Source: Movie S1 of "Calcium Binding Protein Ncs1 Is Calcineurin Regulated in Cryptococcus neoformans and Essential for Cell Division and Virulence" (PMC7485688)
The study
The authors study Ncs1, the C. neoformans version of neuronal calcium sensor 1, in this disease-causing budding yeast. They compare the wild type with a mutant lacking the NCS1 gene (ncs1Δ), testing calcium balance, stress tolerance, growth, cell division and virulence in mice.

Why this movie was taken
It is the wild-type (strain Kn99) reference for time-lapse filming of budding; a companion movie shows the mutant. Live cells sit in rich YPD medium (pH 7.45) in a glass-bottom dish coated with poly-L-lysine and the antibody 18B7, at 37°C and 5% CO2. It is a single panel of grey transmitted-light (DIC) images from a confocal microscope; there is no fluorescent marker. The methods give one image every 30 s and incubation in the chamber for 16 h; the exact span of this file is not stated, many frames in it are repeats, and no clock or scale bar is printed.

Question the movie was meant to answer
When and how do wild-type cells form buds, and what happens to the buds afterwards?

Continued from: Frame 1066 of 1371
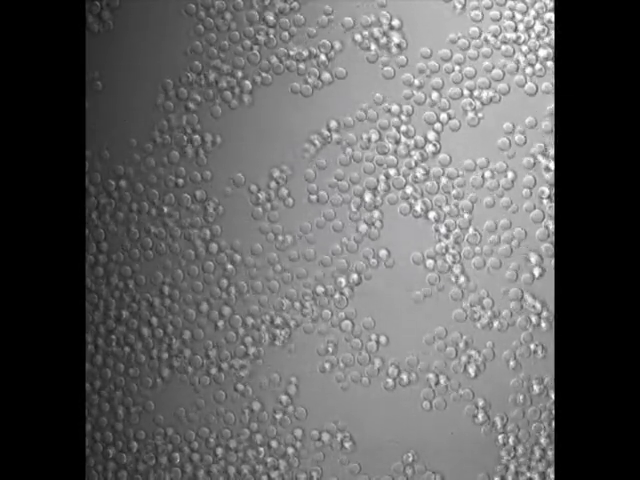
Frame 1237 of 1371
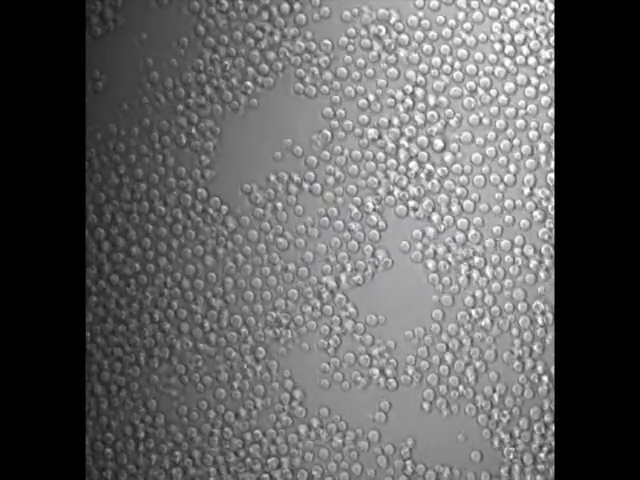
The wild-type population is closing its remaining gaps, so separate families now form an almost continuous sheet. The wedge between the upper-right colony and the sheet beside the chain fills gradually from its edges until it is gone, as expected from daughters leaving their mothers and taking nearby free surface, though drift may add cells. The top-centre rosette, recognisable for about half of the interval, then merges with cells filling in around it.

In the upper right, cells settle into strikingly even spacing with clear medium between their walls. This strengthens the idea that unseen capsules keep cells apart, with neighbours shifting as new cells are added. Overlapping cells persist around the chain, so spreading is incomplete there.

A lone full-sized cell appears in the lower-right gap and stays, so it is probably an arrival that settled. The large gaps near the centre shrink only slowly. Small bodies beside some cells are probably buds, and growth shows no clear stop.

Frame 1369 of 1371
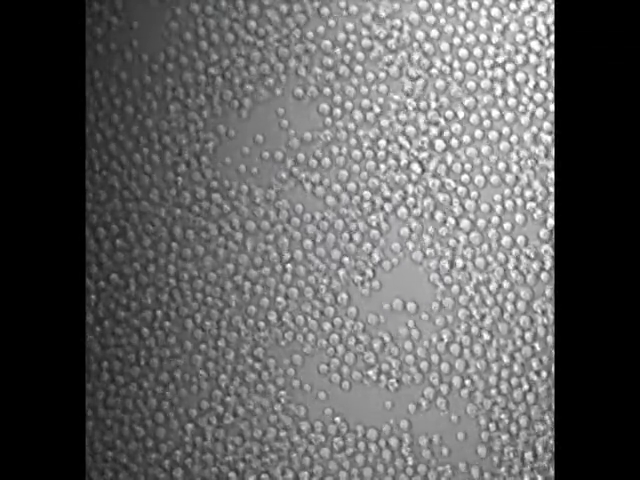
The wild-type population ends the movie still adding cells, and families that began as single yeasts now form one nearly continuous lawn. The open patches above, right of and below centre shrink slowly from their edges, as expected if daughters keep leaving their mothers and taking free surface. The empty upper-left area also narrows to a strip. The patch above centre fills differently near the end: separate round cells appear scattered inside it, so some probably loosened from its rim or drifted in rather than being born there.

In the upper right, the clear medium between cells narrows and more cells overlap or blur. If capsules act as spacers, crowding is now compressing or overriding that spacing, with new daughters pushed upward. The bright stack near the chain persists.

Small bodies beside larger cells suggest that budding continues, though necks are hidden. Over the whole movie, the wild type budded asynchronously, enlarged its buds at fixed sites, released many and budded again, with no visible plateau.

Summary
Wild-type *Cryptococcus neoformans* multiplies by building a daughter at one patch of cortex. From other work, polarised secretion and turgor drive this growth, and septation and wall digestion then free the daughter. At frame 1 most cells were unbudded. Large cells raised the first points by frame 58, but the file holds almost one image until about frame 55, so the real wait before budding is unknown. The points swelled into rounded, narrow-based buds by frame 97, while their mothers barely grew. By frame 256, early mothers had nearly full-sized daughters and new buds beside the old junctions. Daughters pivoted or came away (frames 259–274, and 376 at upper left), and some began their own buds. Small colonies had formed by frame 553. They merged, stacked and spread into a nearly continuous lawn by frame 1369. Cell number rose at least tenfold and was still rising at the end. Passive drift removed, delivered and relocated cells, so local gain is not local birth.

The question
The movie answers partly: clearly for how buds form, less so for exact timing and separation. Wild-type cells bud asynchronously, mostly large ones first, as a point at a fixed site that rounds and enlarges on a narrow base (frames 58–97; later examples 355–382). Buds reach a large fraction of mother size, then many pivot, loosen or leave, while mothers bud again nearby and daughters start buds (256–280, 376, 553). In four mothers followed closely, successive buds appeared about 90–150 frames apart, nominally 45–75 minutes at 30 s per frame. That is near the roughly 75-minute budding period reported in rich medium at 30°C (PMC5137879), but repeated frames make the clock uncertain. The next bud can appear before the previous daughter leaves, so rebudding does not wait for physical release. Other daughters stay clustered. Septum formation and neck cutting are not visible, and crowding hides necks after about frame 724. Comparison with *ncs1*Δ needs the companion movie with a known clock; that file also opens with held frames, so frame counts cannot be compared directly.

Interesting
1. Several mothers rebud beside the previous junction; one at the right made four buds in the same region (about frames 110, 260, 383 and 526). A lasting polarity landmark could guide them, although pivoting daughters blur the geometry. Confidence is moderate. Staining bud scars with calcofluor and filming a bud-site-selection mutant would test it.

2. Some founders lag or stay out of the cycle. A small single in the upper right enlarged before budding, which suggests a size threshold. By contrast, a cell at the left with a dark, granular interior showed no clear bud or growth from frame 97 to 553, so "delayed rather than arrested" does not cover every cell. It may be dead or quiescent. Confidence is moderate for the lag and low for the cause. Unbudded cells of this species may sit in G1 or G2 (PMC8510536), so measuring size at budding, with a viability dye and a DNA marker, would separate these.

3. Lawn cells kept even gaps that narrowed late (frames 1237–1369). Capsules may act as compressible spacers. Confidence is low, because focus changed and coating could also hold cells apart. Labelled capsule antibody and an acapsular *cap59*Δ strain would test it.

